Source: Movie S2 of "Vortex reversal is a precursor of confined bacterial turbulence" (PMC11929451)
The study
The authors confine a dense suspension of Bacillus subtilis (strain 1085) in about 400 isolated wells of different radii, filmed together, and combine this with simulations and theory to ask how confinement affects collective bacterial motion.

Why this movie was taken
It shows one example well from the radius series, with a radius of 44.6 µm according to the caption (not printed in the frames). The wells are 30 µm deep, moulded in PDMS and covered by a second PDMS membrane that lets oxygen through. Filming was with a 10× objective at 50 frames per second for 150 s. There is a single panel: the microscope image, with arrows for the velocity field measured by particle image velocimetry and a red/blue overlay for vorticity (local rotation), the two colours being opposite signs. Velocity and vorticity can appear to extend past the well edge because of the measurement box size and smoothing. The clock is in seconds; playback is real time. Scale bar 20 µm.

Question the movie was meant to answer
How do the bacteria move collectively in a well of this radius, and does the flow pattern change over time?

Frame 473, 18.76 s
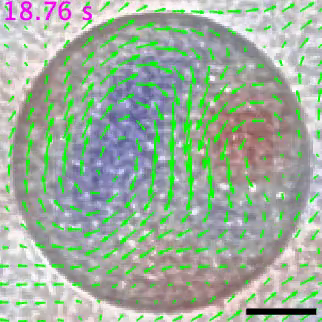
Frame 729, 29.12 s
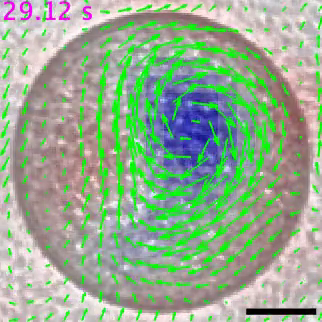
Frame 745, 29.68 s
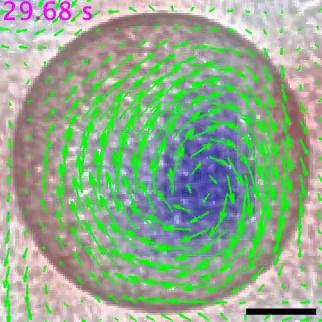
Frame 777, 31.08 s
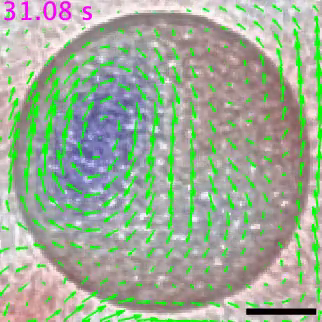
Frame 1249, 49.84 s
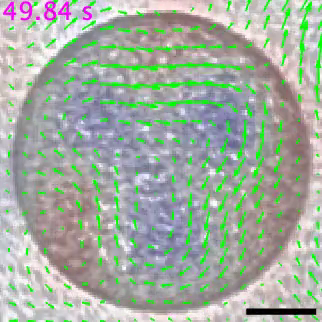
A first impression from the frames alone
Vortex pairs seem to have a preferred direction: counterclockwise partner above, clockwise below, shared stream toward the right wall. Seen: among clearly closed pairs on the contact sheets, the stream runs rightward at about 4.2, 21.3 (clockwise side split in two), 51.2, 72.8, 107.0, 124.0 and 137.5 s. It runs upward at about 25.8, 77.0, 85.7 and 94.1 s, downward at 18.8 s, and clearly leftward only near 132.7 s. Less closed flows at 86.5, 119.8 and 141.1 s are also opposed to the bias. Equivalently, most counterclockwise cores on the sheets sit in the upper half and many clockwise ones in the lower half. Known: a perfectly circular well has no preferred direction, so pair orientation should wander uniformly. Inference: if real, the bias means the well remembers a direction across dozens of reversals, although rotation sense is forgotten within 1-2 s. Possible causes are a wall defect, a leak under the lid, a depth or density gradient, or aerotaxis. Such a fixed asymmetry could also help destabilise a single centred vortex. The sheet sample is small and was judged by eye. Uniform stage drift would add velocity but no vorticity, so it would not easily create this.

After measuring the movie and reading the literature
One bacterial well keeps a weak preferred direction
In one of three tiny round wells of swimming bacteria filmed for 150 seconds, the ever-changing vortex pairs pointed right or upward in 27 of 40 episodes, a moderate bias of unknown cause that was not seen as a common direction across 325 other wells.

What is missing comes first. No long record of other small spin-balanced wells, no device rotation and no independent flow tracking of this well were available, so the cause is untested and the claim rests on one well.

In a perfectly round well, vortex pairs should point anywhere with equal chance. The first reader suspected a preferred direction. I measured the vorticity dipole in 536 frames. The time-averaged map has a counterclockwise lobe above and a clockwise lobe at lower right, and its two halves agree (r=0.70). The mean dipole is 26% of its rms, z about 4, p=4e-4. Of 40 separate pair episodes, 27 streamed right or up and 13 left or down. Several results limit this. Up is as frequent as right (34% and 35% of frames), the axis swings from rightward toward upward during the record, and coarsely thinned tests give a median p of only 0.07. Rotation sense is balanced and does not explain it.

The movie is not the well its caption names. Its radius is about 42.9 um, it matches raw movie sm01 in time, and its spin autocorrelation resembles the paper's R=42.9 um 'random' curve. The paper says wells under 44 um suffer from leakage.

The bias is not clearly present in 2 of 2 other single wells (sm05 z=2.6, sm04 z=1.5). In 325 array wells followed for 20 s, the mean dipole is 2% of rms (z=2.1, another angle). The 272 wells of 44 um or more show no detectable persistence, although injected biases of similar size would give a half-to-half correlation near 0.29. The 53 smaller wells show 0.257 (p=0.007), but mostly rotate clockwise persistently, which can imitate a dipole; the 26 with low spin give 0.164 (p=0.15).

My best guess is a small fixed flaw of this well. A static brightness gradient and slight ovality are seen. Against that, the stream runs roughly opposite to the bright side here, while the array gives a weak correlation of the other sign that fades after illumination correction. Chance and imaging artefact remain possible.

In the parts read, the paper plots spin and mode energies but not mode phase, so the bias is not reported there; it does acknowledge uneven density and leakage. Fig. 2 and Figs 3-4 were seen only as captions. Seven searches found no published equivalent. I rate it a moderate, probably real bias in one well, most likely an ordinary imperfection.

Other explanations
1. Chance in a symmetric well, about 15%. For: one well, direction spotted by eye first, thinned tests reach p=0.07, axis drifts. Against: z about 4, p=4e-4 in a test that does not assume the direction; halves agree r=0.70.
2. Imaging or PIV artefact (oblique light, tilt, overlay), about 15%. For: brightness gradient and uneven wall shading in sm01. Against: uniform drift makes no vorticity (established); array wells show no strong common direction. Not excluded: no independent PIV of this well; my arrow-centroid check gave core direction 28 deg but only z=1.2, with a convergent pattern that shows it was distorted.
3. Device- or room-wide cue (oxygen, gravity, stage tilt), about 5%. For: sm05 and sm04 have similar angles (136, 138 deg) but z=2.6 and 1.5; array means are weakly non-zero (dipole z=2.1 at 46 deg; core velocity z=2.7 at -79 deg). Against: those two measures do not agree with each other or with this well's stream (28 deg), and the dipole is 2% of rms against 26% here. A local cue in a separate small-well field is not excluded.
4. A lasting direction in every well, about 3%. Against: half-to-half correlation 0.056, 0.034, -0.076 for three size groups of R>=44 um; injecting 0.28 of signal rms gives 0.29, 0.15 gives 0.11; non-persistent wells 0.024, n=44. The injection assumes 60% of the variance is signal. Counter-hints: 0.196 (p=0.095, n=18) in non-persistent wells above 49 um and 0.16 in the left region.
5. Off-centre persistent vortex, about 2%. Against: mean spin zero, spin-regressed dipole unchanged.

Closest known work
Nearest paper opened: PMC11929451, the source (partly read). Same wells; it reports a bias of rotation SENSE in leaky small wells, and density differences between wells. What is left as new: a bias of in-plane vortex-pair DIRECTION, in 1 well, without a bias of rotation sense.
No other paper was opened. Seen only as abstract openings in searches: PMC6203773 (B. subtilis vortex lattice imposed by pillar arrays), PMC8112864 (swarming versus swimming in circular microwells), PMC12541401 (confined E. coli droplets, scarce substrates such as oxygen), PMC8850453 (pedestrian vortices with fixed rotation sense). None mentions vortex-pair direction in the text returned. Seven searches cover titles and abstracts only, so absence is weak evidence.

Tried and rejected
- First centre estimate for sm04 was off by about 13 px, giving a false z=7.1; with the fitted centre z=1.5.
- Regressing dipole on spin in persistently rotating wells gave large persistence (0.47-0.74; z=6.6 in sm04); rejected, since it extrapolates far to zero spin and the same coefficient enters both halves.
- Arrow-centroid velocity: z=1.2-1.7, distorted, inconclusive; net through-flow (3D circulation) remains untested.
- Brightness gradient as predictor of stream direction: weak; raw p=0.013 (all) and 0.012 (75 weakly persistent wells), corrected p=0.20 and 0.077, and opposite in sign in the main well.
- Not done: matching the main well to a well of the array; test of whether asymmetry destabilises a central vortex.

